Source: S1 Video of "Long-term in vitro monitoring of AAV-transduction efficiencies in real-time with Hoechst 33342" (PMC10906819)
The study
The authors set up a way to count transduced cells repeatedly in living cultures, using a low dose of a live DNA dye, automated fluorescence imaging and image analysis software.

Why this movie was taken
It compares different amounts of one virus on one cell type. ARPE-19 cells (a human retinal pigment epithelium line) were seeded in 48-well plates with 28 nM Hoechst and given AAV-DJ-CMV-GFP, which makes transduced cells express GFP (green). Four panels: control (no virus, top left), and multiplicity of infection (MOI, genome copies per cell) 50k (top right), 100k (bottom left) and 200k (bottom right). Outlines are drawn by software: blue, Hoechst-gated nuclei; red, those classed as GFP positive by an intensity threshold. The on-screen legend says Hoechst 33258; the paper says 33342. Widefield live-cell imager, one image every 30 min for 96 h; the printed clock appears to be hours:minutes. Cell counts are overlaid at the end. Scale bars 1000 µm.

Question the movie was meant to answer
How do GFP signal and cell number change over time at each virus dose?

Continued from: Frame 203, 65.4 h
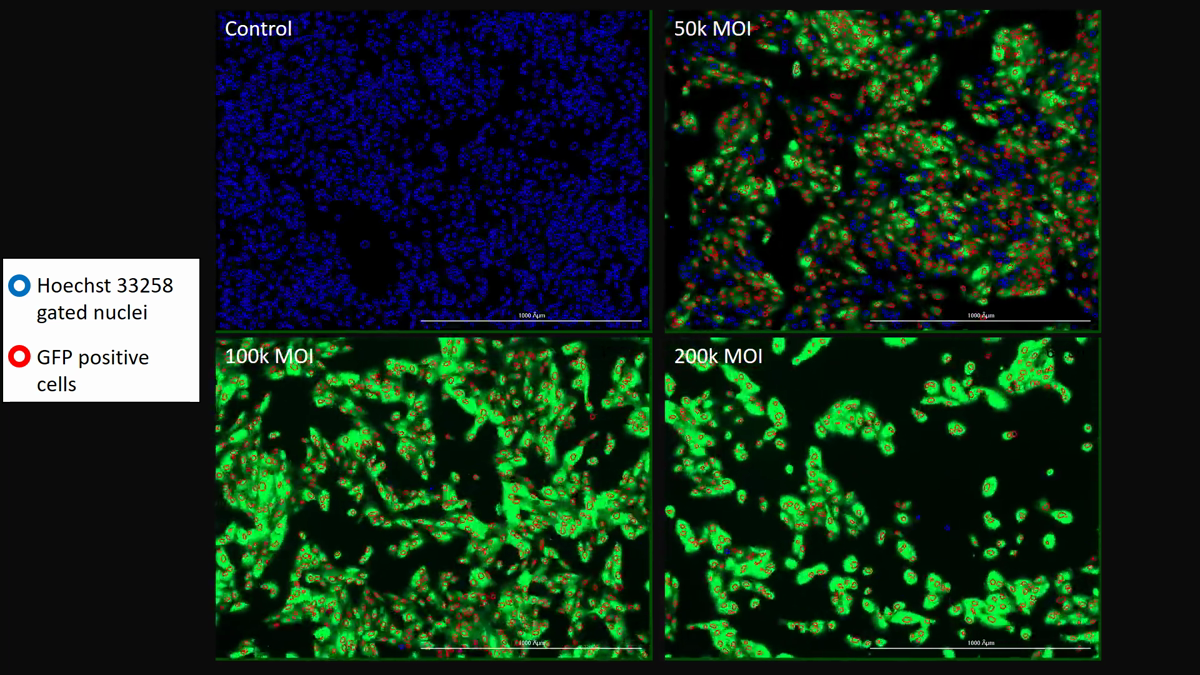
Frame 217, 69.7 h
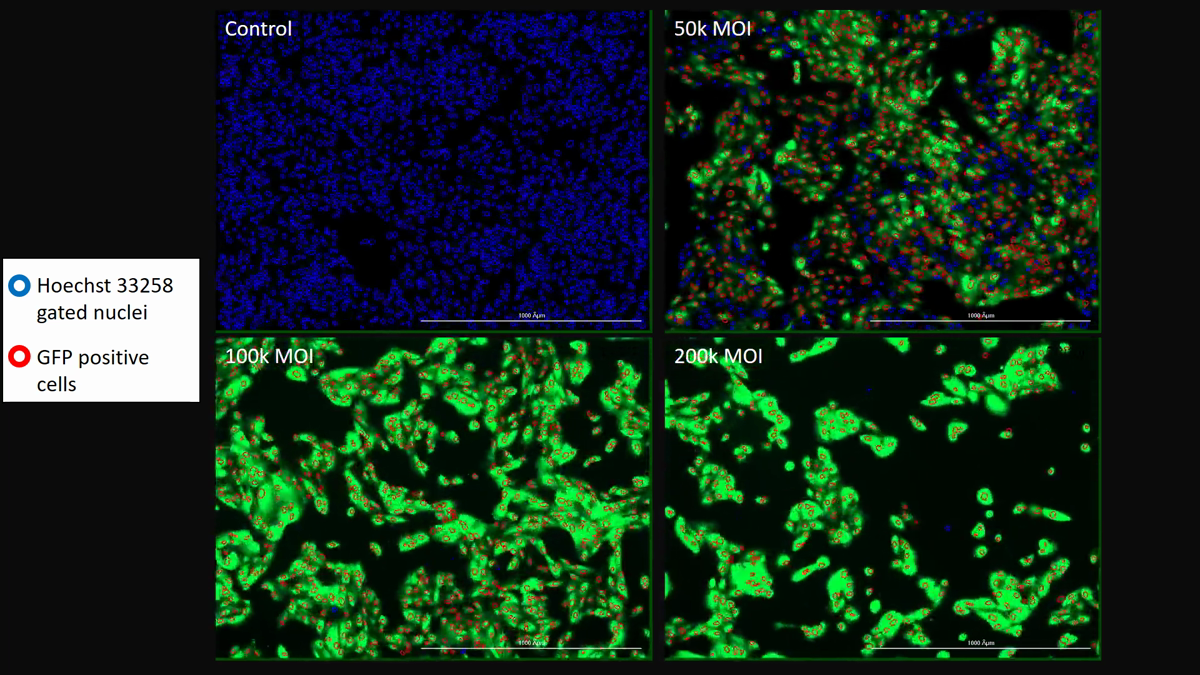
ARPE-19 cells at 200k keep tightening their adhesions into separate islands rather than filling space. The lower cluster contracts progressively from a loose sheet with projections into a compact, star-shaped mass. The upper cluster parts from a neighbouring group, and a gap opens within the left-hand network. Probably, actomyosin tension and cell-cell adhesion outweigh spreading here. Gated nuclei there have now fallen by about a fifth from the peak near 50 h. Few central nuclei are outlined in the thickened mass, so piling up probably hides some of them and exaggerates the loss.

A small, round, GFP-bright body without a gated nucleus persists in the nearby gap, consistent with a dying cell or fragment, but there is still no wave of death.

At 100k, the thin process near the far edge withdraws by about 67.5 h, and strands thicken into masses separated by wider gaps, with no net gain of nuclei. At 50k, in contrast, GFP-positive cells enter the upper part of the left-hand gap, while negative groups persist. Control cells narrow their round gap further, so the difference in net expansion remains.

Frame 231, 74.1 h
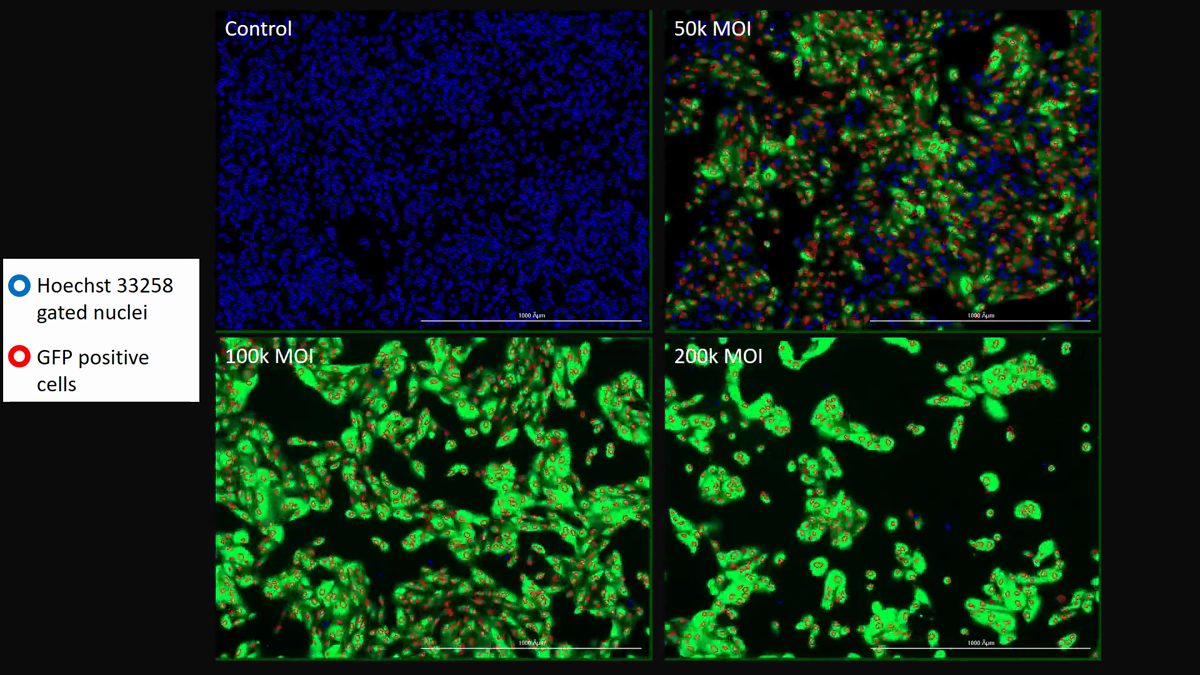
ARPE-19 cells at 200k are becoming more compact, and several isolated ones lose their elongated shape. One long GFP-bright cell below the central cluster stays stretched until about 72 h, then rounds within roughly 2 h, and another in the right-hand gap also shortens. Neither visibly divides, so reduced spreading is more likely than completed mitosis. It may be early stress, but both keep bright GFP and gated nuclei, so they have not clearly died. Elsewhere, the upper-right cluster puts out cells or projections, and two upper-left groups join, so adhesion and motility persist.

At 100k, aligned cells close a small hole beneath the central band while the strand above thickens into a mass, again redistributing cover rather than clearly adding cells.

At 50k, many bodies look dimmer although most of their nuclei remain positive, while negative groups persist. Division probably dilutes episomes and GFP there; CMV silencing is also possible. Control nuclei nearly fill the diagonal gap and encroach further on the round one, maintaining the proliferation contrast.

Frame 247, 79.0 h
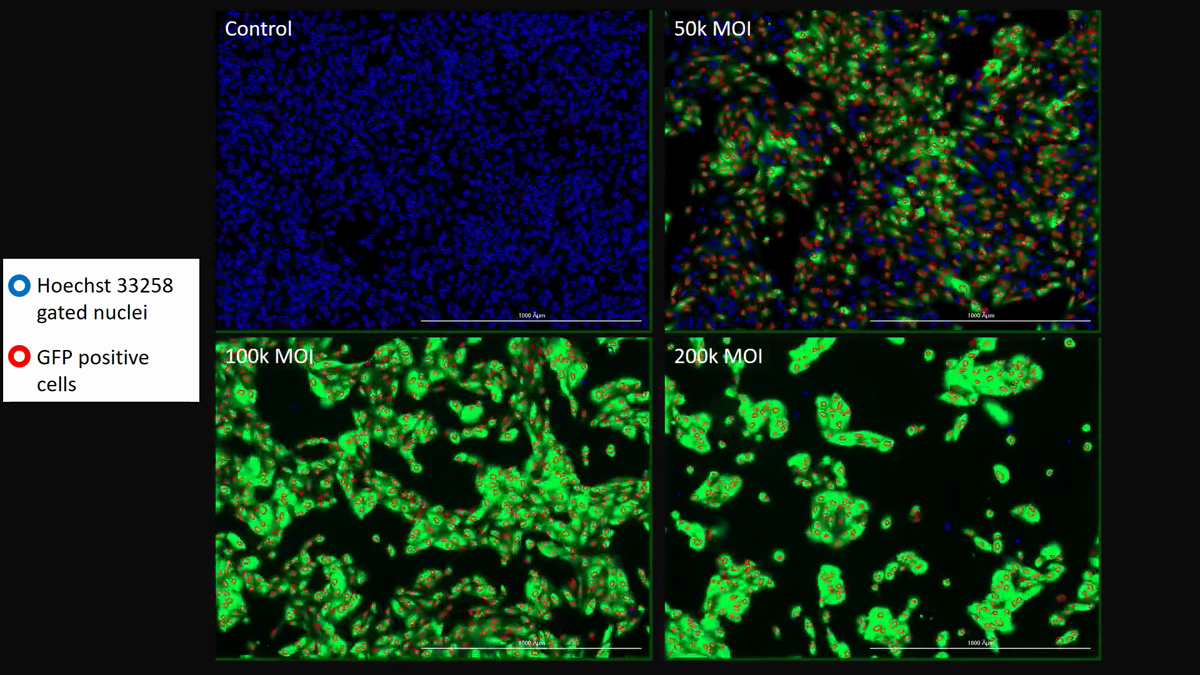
ARPE-19 cells at 200k keep consolidating into islands while the space between them stays open. The upper-right cluster draws in its projections and thickens into one compact mass, and the central cluster rounds up. Tension and cell-cell adhesion probably still outweigh spreading. Some isolated cells have become smaller and rounder, so stress or partial detachment remains possible, but no wave of death appears. The few tiny negatives in bare areas have no visible cell bodies, so they are probably debris.

At 100k, two neighbouring masses progressively close the cleft between them and join a thickened band below the central gap. That gap stays open, so cells are mostly redistributing.

Control nuclei advance from the rim of the round gap and now appear inside it, leaving little of it empty. Migration and division both probably contribute. At 50k, negative groups persist and bright clusters loosen and dim further, consistent with dilution by division or cells spreading thinner. Expansion therefore still separates the control from 200k.

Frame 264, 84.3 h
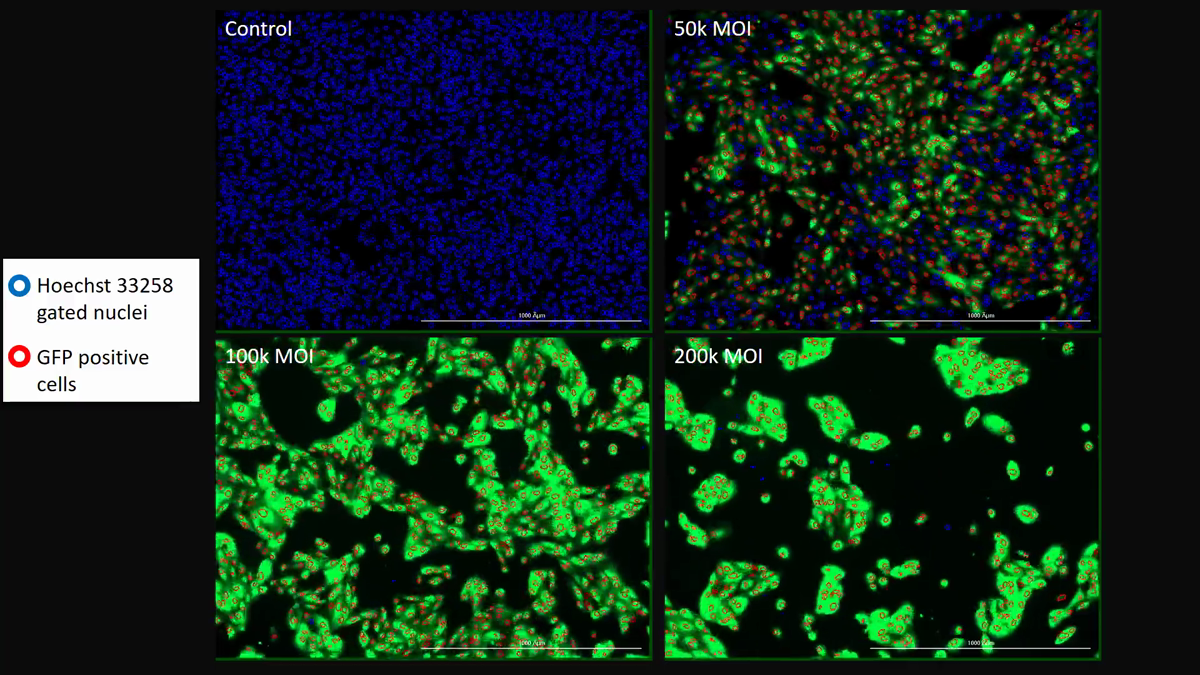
ARPE-19 cells at 100k are now under enough tension to reshape whole gaps. In the upper-left part of that well, a tongue of cells pulls away from the mass above it by about 81.5 h, then contracts into a rounded island inside a widening gap. The surrounding strand is drawn into a smooth arc, as expected of cohesive, contractile cells resisting detachment, probably through actomyosin along the free edge. Elsewhere the right-hand mass extends a column upward beside the central gap, and a deep bay opens between the column and the rest of the mass. Loose lower strands gather into separate clusters.

At 200k, single cells stay short and rounded while the central cluster becomes ragged, and bare areas remain uncolonised, but the earlier fall in gated nuclei has stopped. The blurred bright body below the upper-right cluster regains a gated nucleus briefly at about 81 h, so a living cell lying out of focus is more likely than a dying one.

At 50k, bright clusters break up into dimmer, elongated, still mostly positive cells among growing negative groups, so dispersal and spreading explain some of the dimming alongside dilution. Control density changes little; a patch of its round gap remains open, so filling there has slowed, possibly through crowding.

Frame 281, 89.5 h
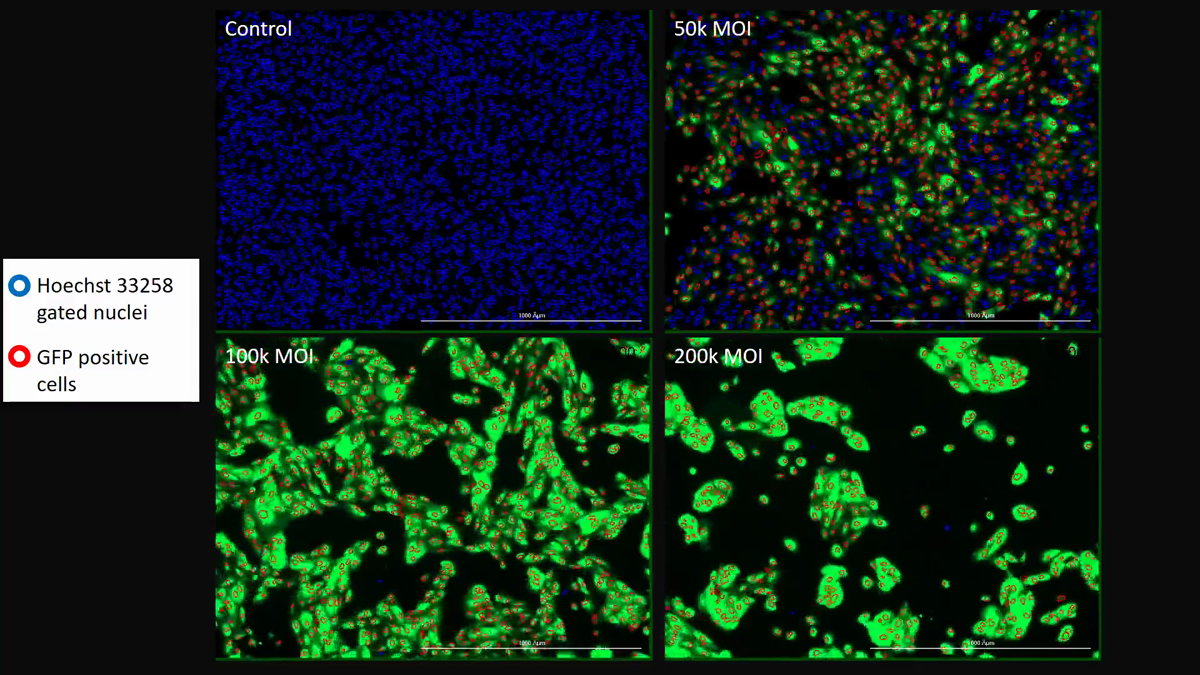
ARPE-19 cells at 100k are redistributing mechanical tension across a connected network. Beneath the upper-left gap, cells stretch into parallel columns with slits opening between them from about 86 h, while the arc above thickens into a bright knot. They are probably pulled between two contractile edges but held by their remaining adhesions. The isolated island drifts toward the edge of its gap but has not yet rejoined it. Farther right, the column reaches a strand above it at about 85–86 h and bridges the mouth of the bay beside it, so that the bay becomes an enclosed gap, which then narrows.

At 200k, two upper-left islands close to within a narrow slit of each other, yet single cells stay rounded and the bare areas remain empty. The blurred body below the upper-right cluster draws in and shows a gated nucleus from about 86 h, beside a smaller elongated cell, so it is a living cell that had been out of focus.

At 50k, bright cells become sparser among dim positives and increasingly numerous negatives, consistent with dilution and spreading as well as growth of untransduced cells. Control cells narrow their round gap slightly further, so crowding has slowed expansion without stopping it.

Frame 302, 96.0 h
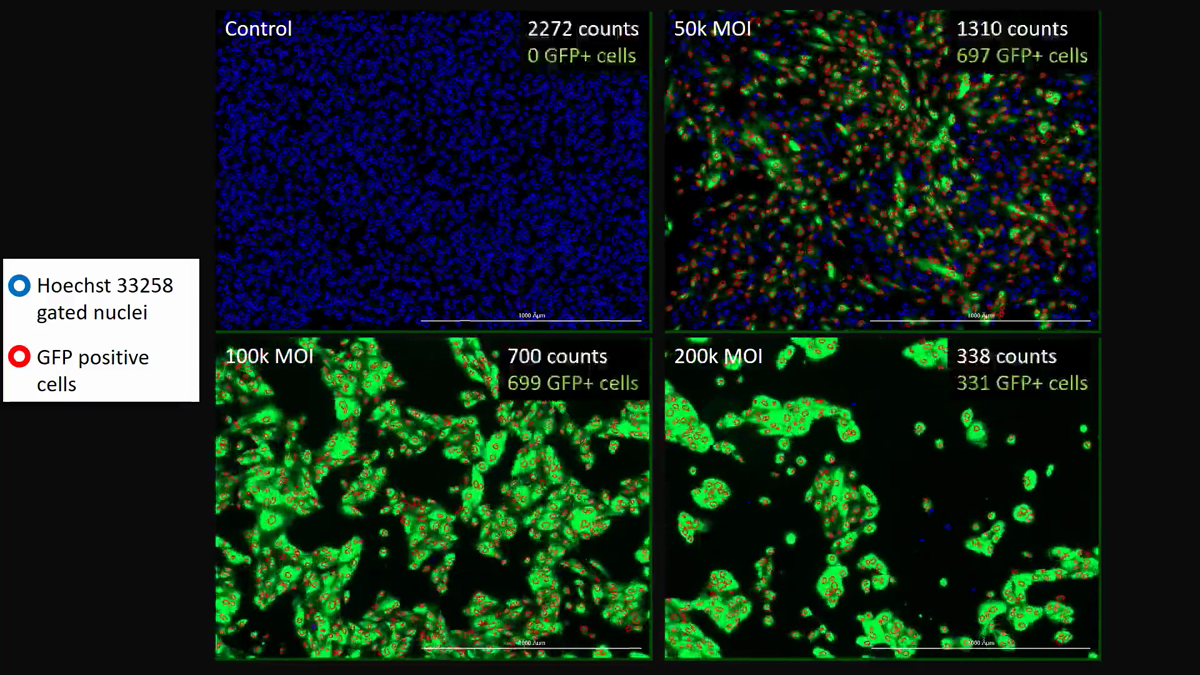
The ARPE-19 cultures end with a dose trade-off: more virus transduces a larger fraction but leaves fewer cells. Final counts fall from 2272 in the control to 1310, 700 and 338 with rising dose, about 12-, 7-, 3.4- and 2-fold the 3 h numbers, while the GFP-positive share is about 53%, nearly 100% and 98%. Dose therefore changed the final fraction as well as timing. 50k and 100k yield equal numbers of transduced cells (697 and 699), with 200k giving only 331; its seven negatives are probably mostly debris.

At 50k, positive nuclei have stayed roughly constant since about 58 h, so the net gain since then is the negatives, now 613. Continued growth of untransduced cells fits, with dilution or silencing possible in others. Piling may undercount the islands, but probably cannot explain a nearly sevenfold deficit at 200k, which peaked near 50 h, lost about a fifth of its gated nuclei by 70 h and has not recovered. Slower division is well supported; limited loss is likely but not proven.

At 100k, the band between the upper-left and central masses gives way between about 91 and 93 h, joining two gaps, as contractile tension probably overcomes adhesion, and the isolated island rejoins the gap wall. At 200k, two upper-left islands fuse by about 93 h while the others remain separated. Control cells nearly close their round gap.

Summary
AAV-DJ is known to deliver single-stranded genomes that must become double-stranded before the CMV promoter can drive GFP; these mostly stay episomal, so division dilutes them [PMC3792901]. At 3 h ARPE-19 cells were sparse at broadly similar density in all wells, and the few positive calls were probably artefacts. Real positives appeared from about 8:30 at 200k and 100k, and rose clearly after 10:30 at 50k. By about 21–26 h nearly all cells at the two higher doses were positive; at 50k the positive share peaked at about 77% near 43 h. GFP then accumulated until many bodies looked saturated (about 54 h). All wells grew alike until about 15 h. Growth then slowed in order of dose: 200k fell behind from about 15–20 h and 100k by about 27 h, and 50k stayed near the control until about 38 h. Net growth stopped at about 50 h in both high-dose wells; 100k then stayed level, while gated nuclei at 200k fell by about a fifth, mostly between 54 and 68 h. Control cells became a nearly continuous sheet and 50k cells largely filled their gaps by 96 h. High-dose cells kept moving but gathered into contractile islands, while bright 50k clusters dimmed and dispersed after about 70 h.

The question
Higher dose brought GFP on earlier, made it brighter and transduced a larger fraction, but left fewer cells. The 15 h and 26.8 h frames show the timing and the first growth differences, 49–69.7 h the stall at 100k and the fall at 200k, and 96 h the counts: 2272, 1310, 700 and 338 nuclei with rising dose (about 12-, 7-, 3.4- and 2-fold the 3 h numbers), of which 0, 697, 699 and 331 were positive. Thus 100k gave no more transduced cells than 50k, and 200k gave about half as many.

The movie answers partly: direction and order are clear, but numbers are printed only at the end, one field represents each dose, bright GFP saturates, and piling or loss of focus hides nuclei. Spillover from bright neighbours can also turn a dark nucleus into a positive call. It does not fully separate slowed division from loss.

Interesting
1. At 200k, cells move but roughly double once and then stop, with a later fall in gated nuclei. Slowed growth is well supported; its cause is a guess. AAV infection of normal dividing cultured cells is reported to cause a G2 arrest attributed to its terminal repeats [PMC3219675], and AAV-driven GFP is toxic to retinal pigment epithelium in mice, probably through translational stress [PMC13621990, a preprint]. Nuclear outlines were no larger than in the control, so they do not themselves point to a G2 arrest. Test with EdU, DNA content, γH2AX, p21, an unfolded-protein-response marker and a death dye, comparing promoterless vector and empty capsids.

2. At 50k, the positive share fell from about 77% near 43 h to 53% at 96 h. From about 58 h the number of positive nuclei stayed nearly constant while negatives more than doubled, and GFP dimmed from about 70 h. Outgrowth of untransduced cells probably contributes most, but positives dividing and dropping below the threshold, or CMV silencing, would leave the same counts. The fall is fairly certain, its cause is not. Test by lineage tracking, vector genomes per cell, and blocking division.

3. High-dose cells condense into islands (61.4–96 h), suggesting that contractility and cell-cell adhesion outweigh spreading. The behaviour is clear; whether virus causes it or low density permits it is unknown, because control cell bodies are unlabelled. The fall in gated nuclei at 200k came during this condensation, so part of it may be nuclei hidden by piling. Test with density-matched, membrane-labelled controls, a ROCK or myosin inhibitor, and three-dimensional nuclear counts.

